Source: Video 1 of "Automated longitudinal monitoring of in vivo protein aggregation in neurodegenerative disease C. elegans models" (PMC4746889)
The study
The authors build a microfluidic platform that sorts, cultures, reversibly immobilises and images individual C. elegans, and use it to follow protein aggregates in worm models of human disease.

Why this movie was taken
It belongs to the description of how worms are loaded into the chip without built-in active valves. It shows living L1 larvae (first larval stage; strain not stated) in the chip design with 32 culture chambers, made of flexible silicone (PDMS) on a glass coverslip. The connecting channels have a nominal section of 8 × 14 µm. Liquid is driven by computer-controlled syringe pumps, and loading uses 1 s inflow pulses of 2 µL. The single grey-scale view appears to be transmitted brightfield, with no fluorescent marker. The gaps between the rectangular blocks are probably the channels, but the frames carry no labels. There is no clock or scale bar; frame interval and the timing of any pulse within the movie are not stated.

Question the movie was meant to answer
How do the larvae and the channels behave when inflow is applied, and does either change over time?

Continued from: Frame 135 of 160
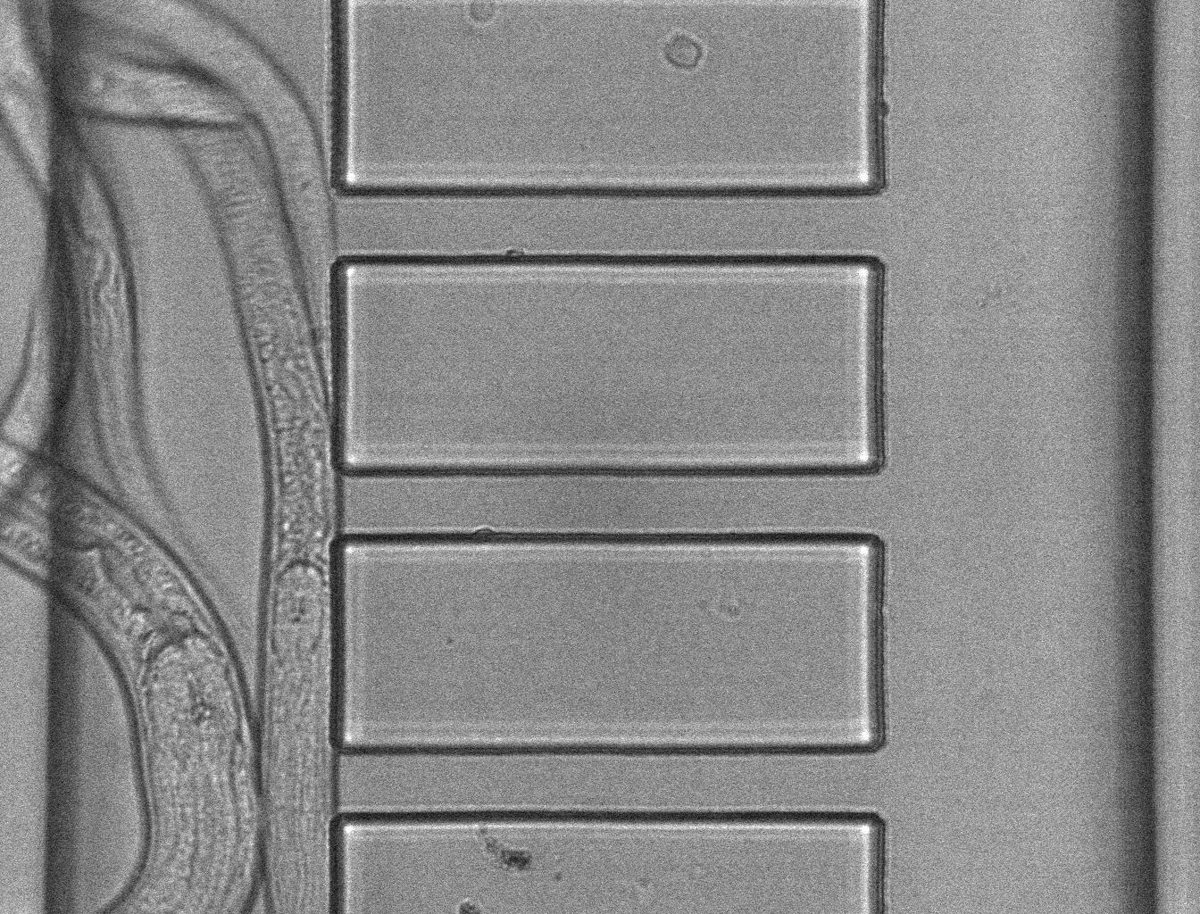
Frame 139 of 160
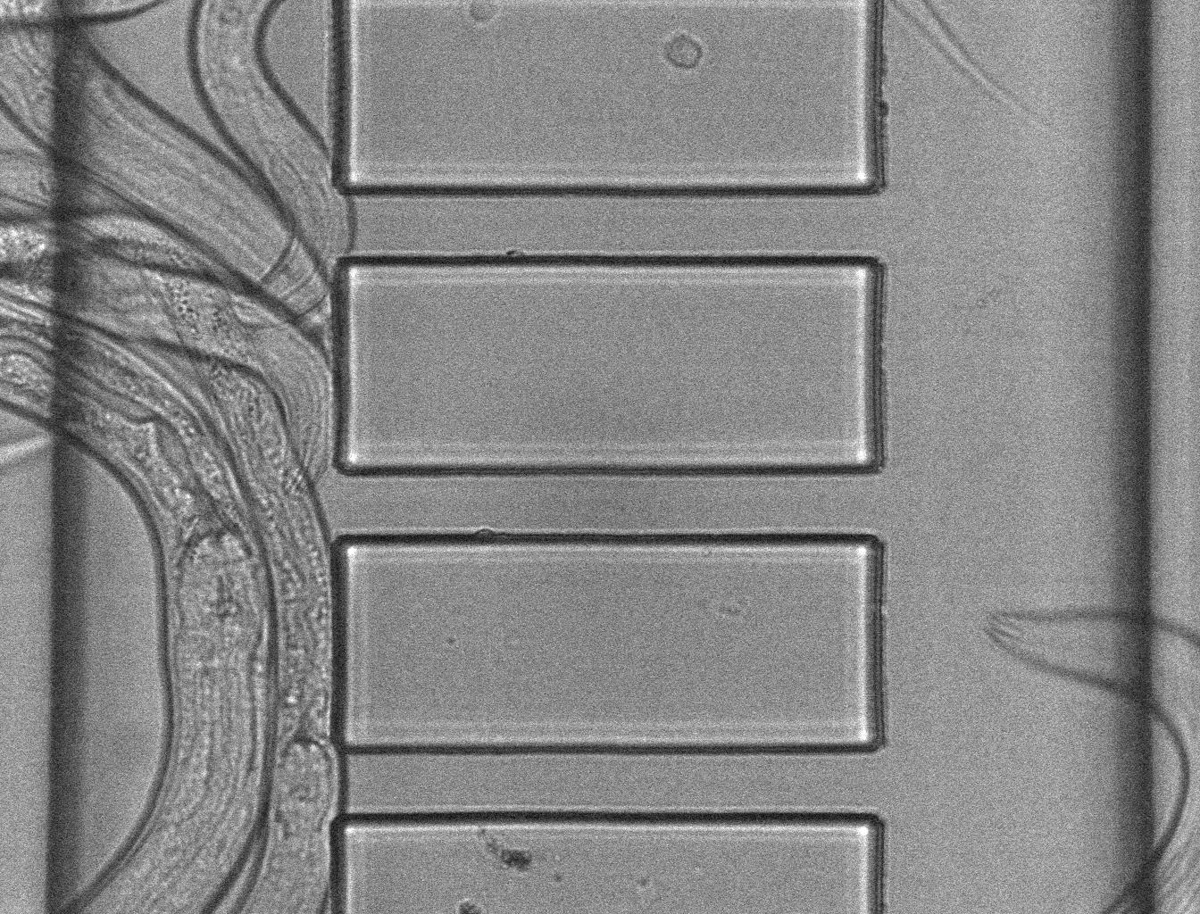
The larvae have suddenly crowded the gates again, perhaps through an inflow pulse, yet the best-placed animal still failed to cross. Within one frame several bodies pressed against the blocks, fine tails trailed briefly into the middle and lowest gates, and a head entered the upper gate. It gained ground ever more slowly to about a quarter of the way, then withdrew in one step. Its trunk, far wider than the gap, plugged the mouth, which supports wedging as the limit; the quick exit is probably muscle-driven reversal. Meanwhile two larvae lying side by side slid in opposite directions, the narrower headward and the wider tailward, which favours independent crawling for these two.

A larva with a tapered head and visible mouth now bends freely in the far space, and a fine tail lies near the upper block's far corner. These animals may be earlier crossers or may have come through gates outside the view. All three gates have widened by about another 2% during this crowding, so crowding and widening again go together, as they would under rising pressure.

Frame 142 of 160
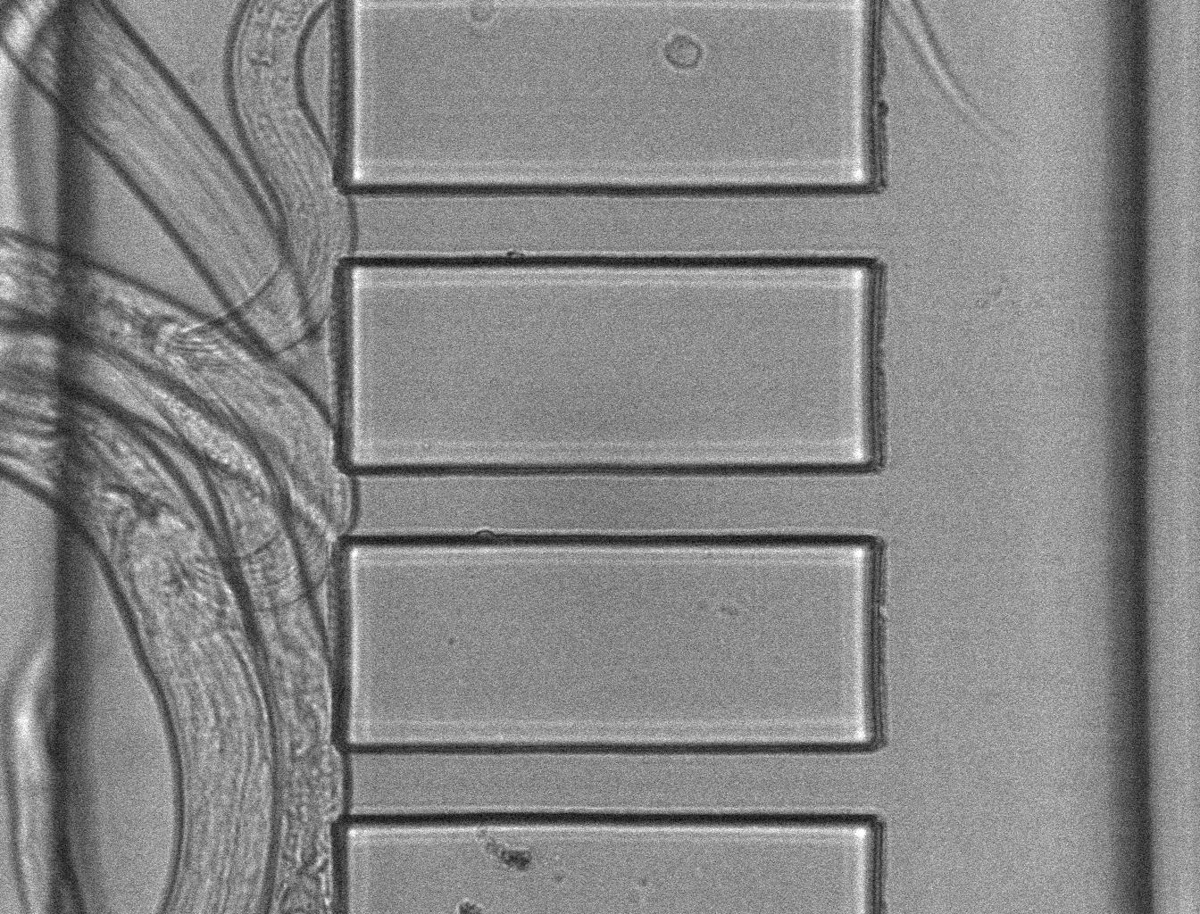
The larvae now block the gates with their flanks rather than entering them, which shows how orientation can prevent passage. Bodies pressed along the blocks bow shallowly into all three gate mouths, as soft, pressurised tubes would under crowding or a pressure difference. Lying broadside, each presents a long, wide flank instead of a tapered end, and internal pressure and cuticle tension probably resist further bulging.

One larva pushed its head along the middle block's face over two frames, stopping just short of the middle gate, then was no longer there one frame later. Retreat or turning by body-wall muscle is likely, although overlapping bodies hide which. The narrower larva beside the gates meanwhile continued headward, parallel to the block faces, until its pharyngeal bulb left view. The larva bending in the far space disappeared within one frame, while the tail near the upper block stayed.

All three gates widened by a further 3% with no body along them, which fits inflow building pressure behind the blocked mouths, although a focus change could add to it. No transit occurred.

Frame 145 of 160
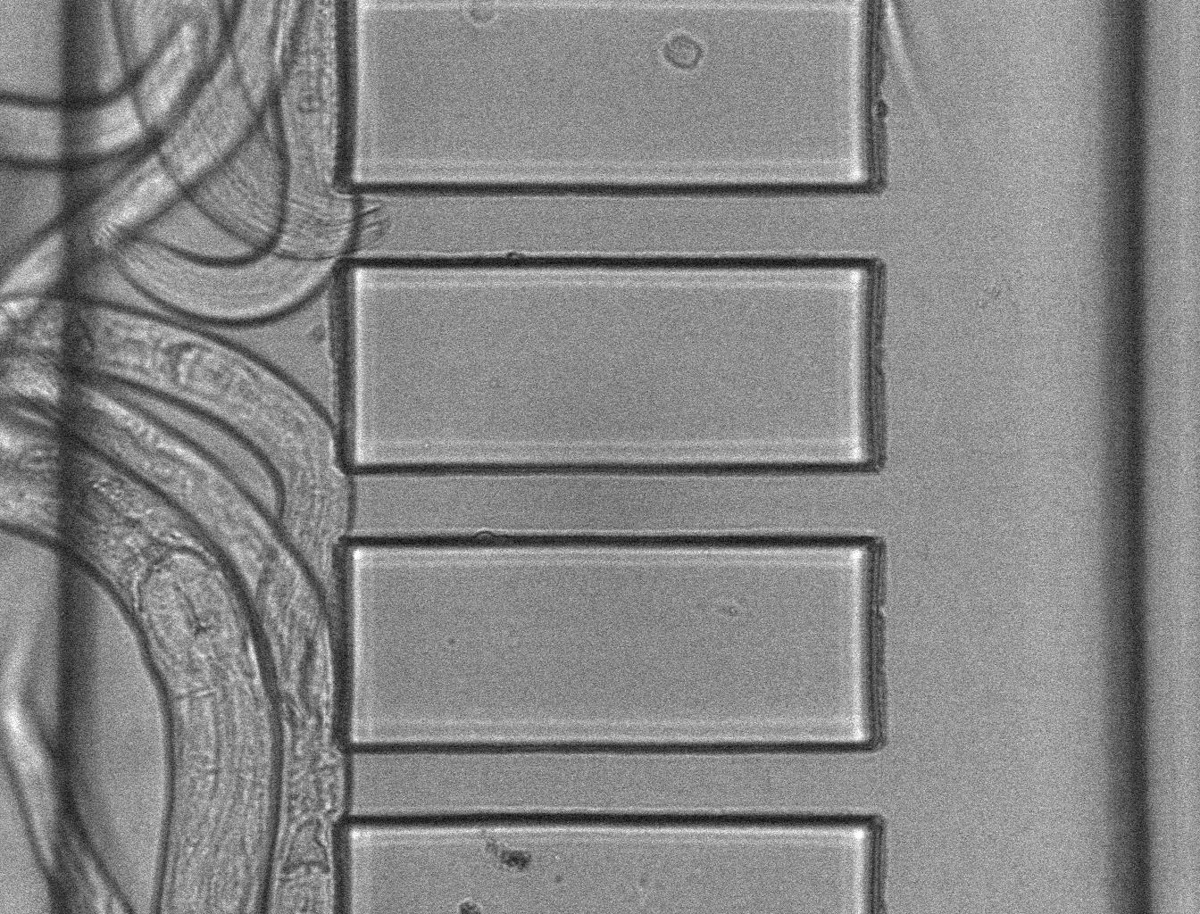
The larvae remain jammed at the gates, but the plugs they form are leaky and temporary. A fine tail slipped past the flank bowed into the middle gate and was gone one frame later; a small ridged tip, probably a head, has now just entered the upper gate beside another larva's flank. The bodies overlap, so there is probably enough depth for slender ends to slide over or under a neighbour, while wider trunks stay outside.

The larva blocking the upper gate holds a tight hairpin, its outer flank in the mouth and its tapered end turned away from the channel. Sustained one-sided body-wall muscle contraction could hold this bend, though crowding may help. The wider larva beside the gates has slipped slightly farther tailward, and the tail in the far space has partly withdrawn. These unco-ordinated movements suggest active crawling on top of any shared push. No larva passed. The gates have gained only about another 1% but are now about 15% wider than at the start, so whatever opens them has lasted rather than pulsed.

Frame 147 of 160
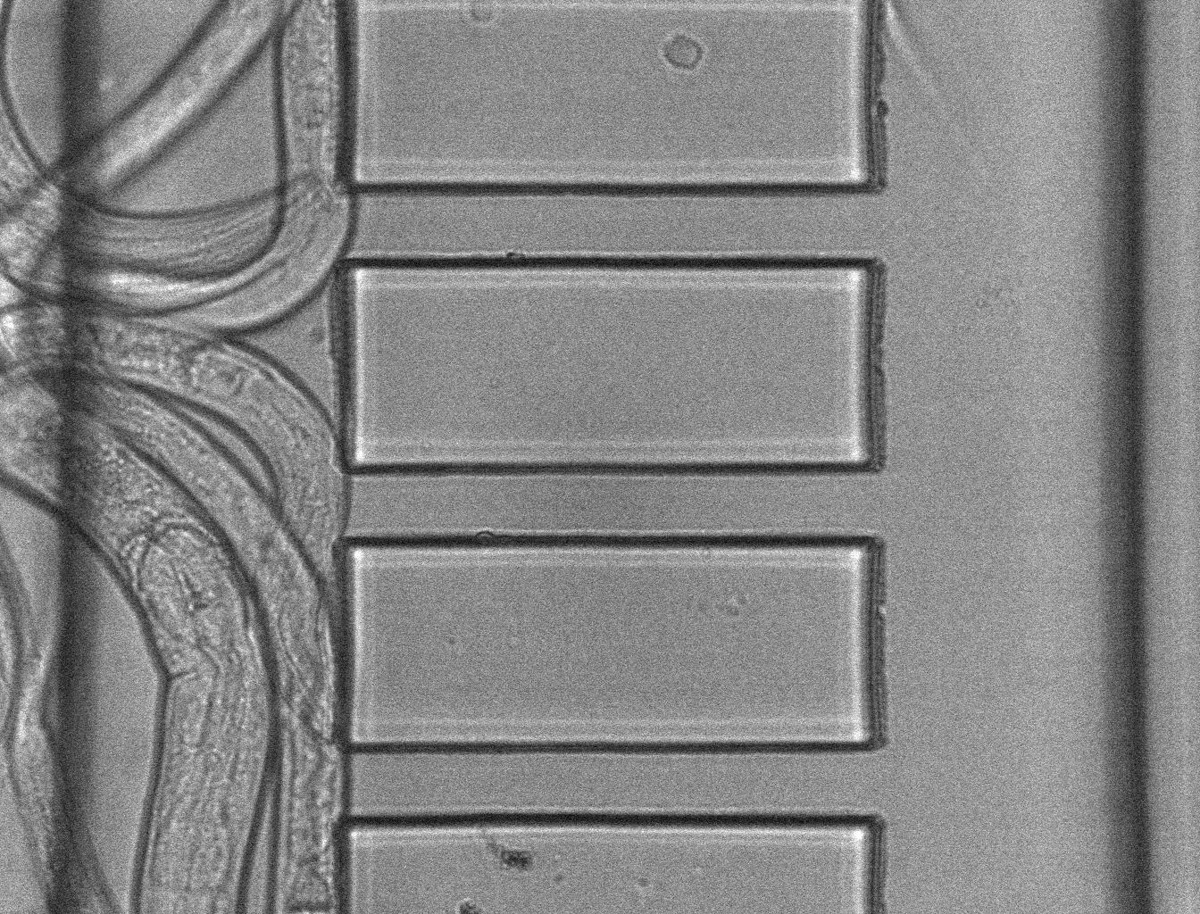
The larvae have made another brief, reversible head-first probe, and still none crosses. The ridged tip, probably a head, slid past its neighbour's flank to roughly a tenth of the upper channel, then withdrew one frame later and now bends toward the upper block's corner. Its trunk had turned into better line with the gate, so the retreat was not simply misalignment. The advance stopped well before a pharyngeal bulb reached the mouth. Contact with the walls and the neighbour may have triggered reversal by body-wall muscle, although the pressing bodies could also have levered it out.

The wide larva slips slightly farther tailward while its head-side trunk swings away from the blocks, and a sharp crease deepens on the inner side of its bend. The soft cuticle probably buckles there as the muscle beneath shortens or neighbours press on it. The flanks remain bowed into the lower two gates, so crowding persists. The gates hold the greatest width reached so far, so pressure may still be raised; the retreat shows that it does not by itself force a head through.

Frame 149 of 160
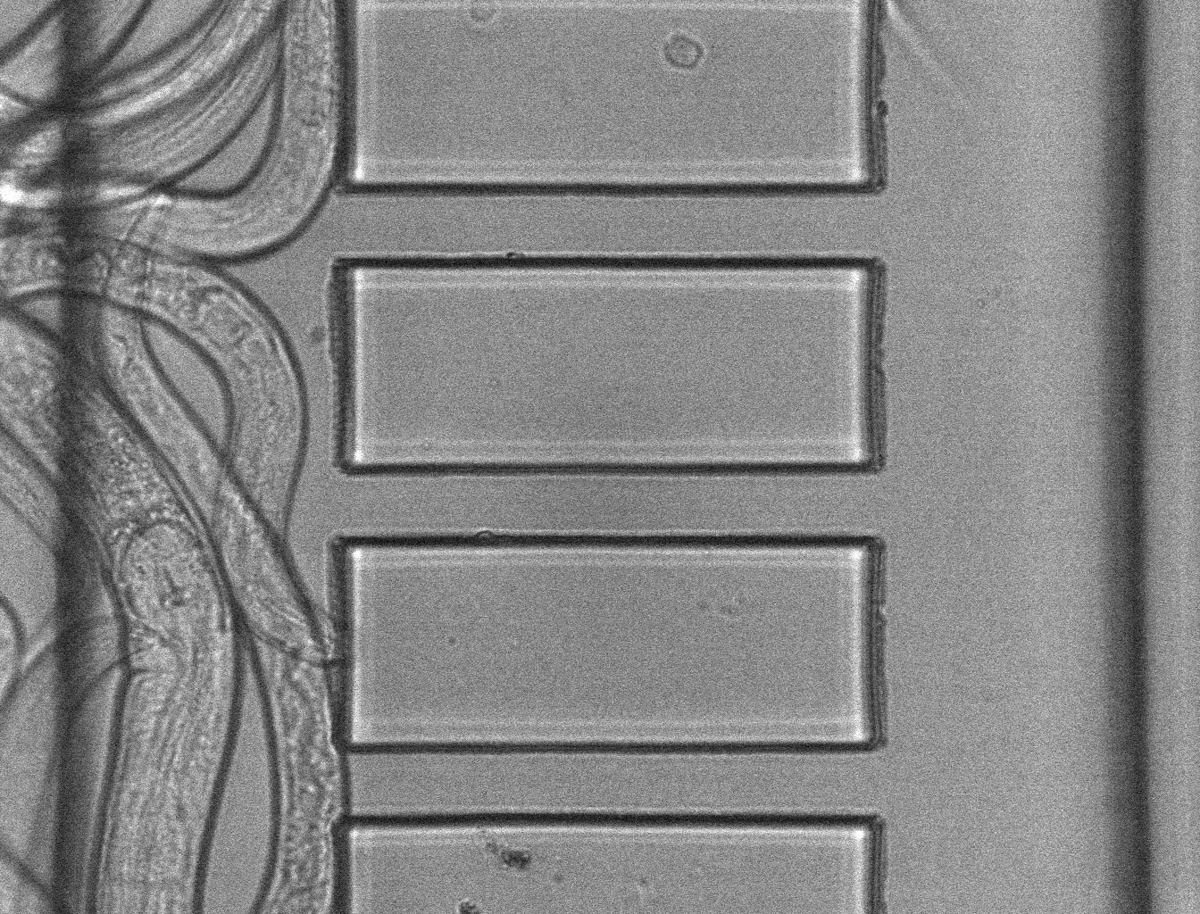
The larvae are now unplugging the upper two gates, one after the other. The hairpin flank drew out of the upper mouth first and the flank in the middle mouth peeled off the block one frame later, while the larva beside the lowest gate stayed bowed across it. A fall in shared pressure could loosen the crowd, but the stagger and the still-wide gates point more to local body-wall muscle bending and neighbours shifting.

The ridged tip backed away from the upper block's corner and then disappeared among the overlapping bodies. Another tapered end, lying near the lowest gate's upper corner, slid back along the block face without entering. The wide larva swung away from the blocks with its inner crease still present and little further tailward slip, so its recent crawling has probably paused.

Even with two mouths freed, no larva entered, so open access is not enough for passage. The gates stayed about 15% wider than at the start as the flanks left, so the pressing bodies are not what holds them open; lasting fluid pressure or changed focus would fit better.

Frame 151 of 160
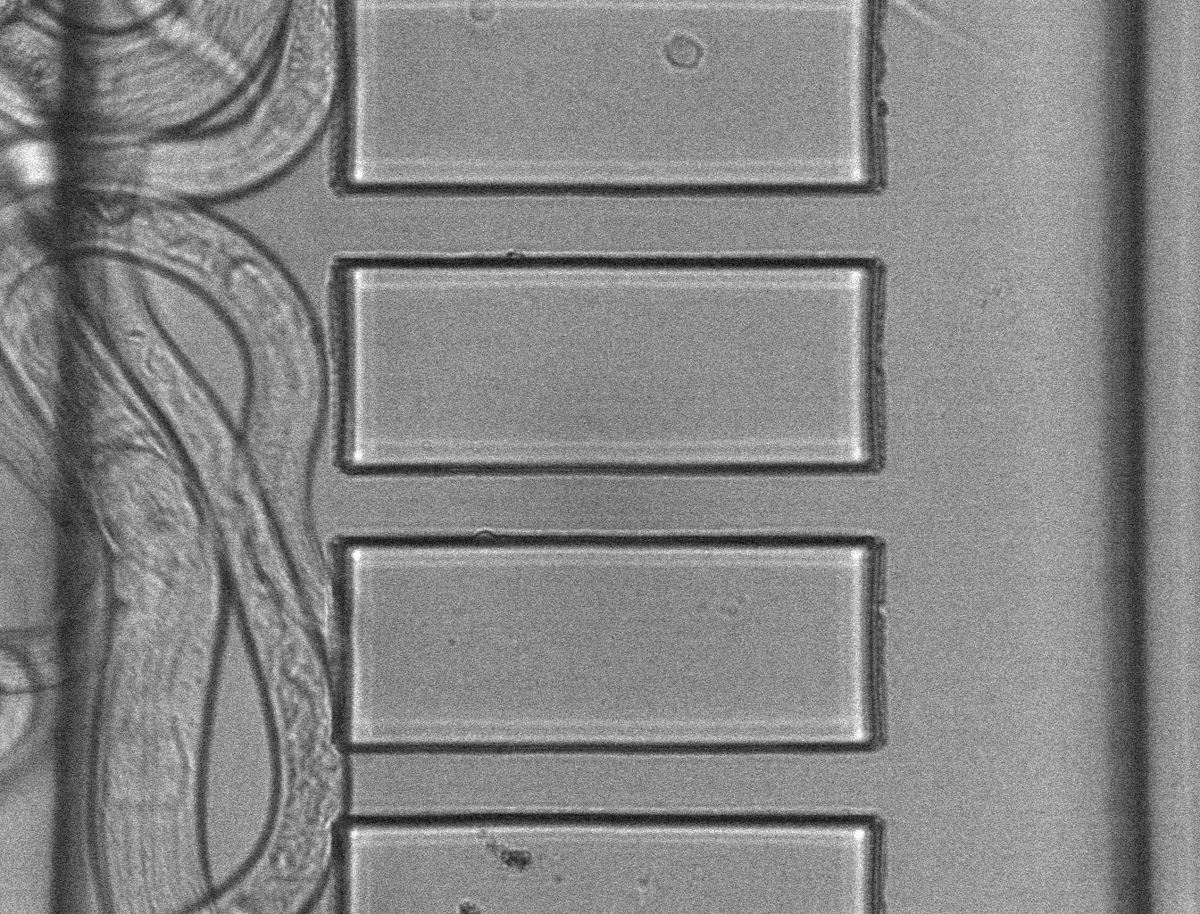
The larvae are still working along the gates rather than through them, and neighbours moved in different ways. First, the curved larva swung back against the block between the upper and middle gates. One frame later, the hairpin larva drew its bend farther from the upper mouth while the wide larva slid tailward by most of its own width, carrying its pharyngeal bulb and crease along. Its "paused" crawling was therefore only a brief hesitation. The crease travelling with the bulb suggests a kink fixed to that stretch of body, although its bend is now shallower.

The granular larva still bows across the lowest mouth, yet the part beyond it has curled away from the blocks, probably by local body-wall muscle contraction. The probing tapered end is lost among overlapping bodies. The tail in the far space swung outward, so that animal remains active.

The upper mouth is clear, yet no larva enters and no gate changes width. Nothing here requires an inflow pulse, though a weak one could go unnoticed.

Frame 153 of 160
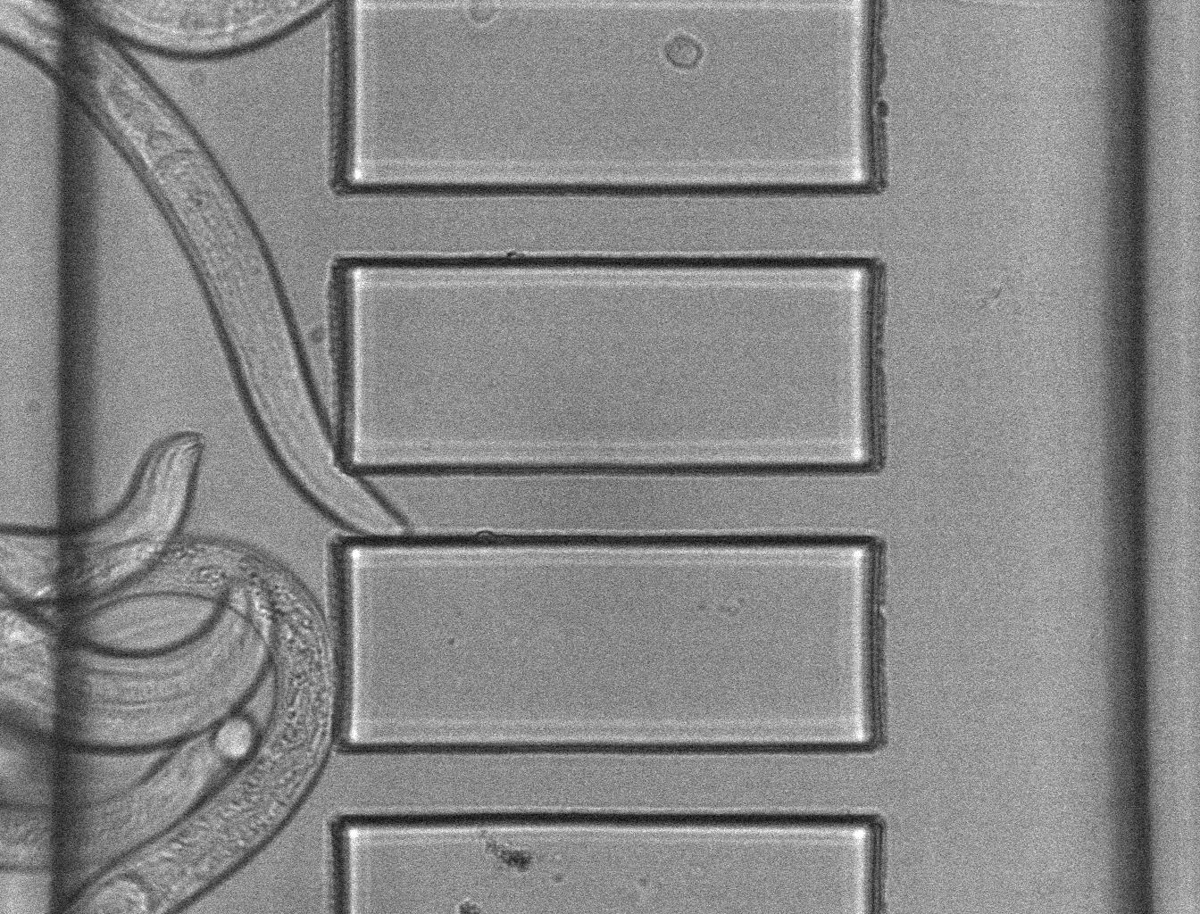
The larvae have abruptly dispersed from the upper two gates, and a narrower animal is now testing the middle one. Several bodies left within one frame, so a shared flow change, perhaps a pulse ending or brief backflow, is possible. However, the granular larva stayed against the lowest mouth, curling more tightly, and only cleared it one frame later. That difference still fits independent body-wall muscle activity, and the blurred moving ends show how fast these animals can bend.

The newcomer has reached only about a tenth of the way into the middle gate, and I cannot tell whether head or tail leads. It crosses the mouth obliquely, its flank on one block corner and its tip against the opposite wall, so it probably must straighten to advance. Nearby, a tapered end, probably a head, swings freely above the granular larva and turns away from the gates.

The tail in the far space has left view. No transit occurred, and the gates kept their width as the crowd cleared.

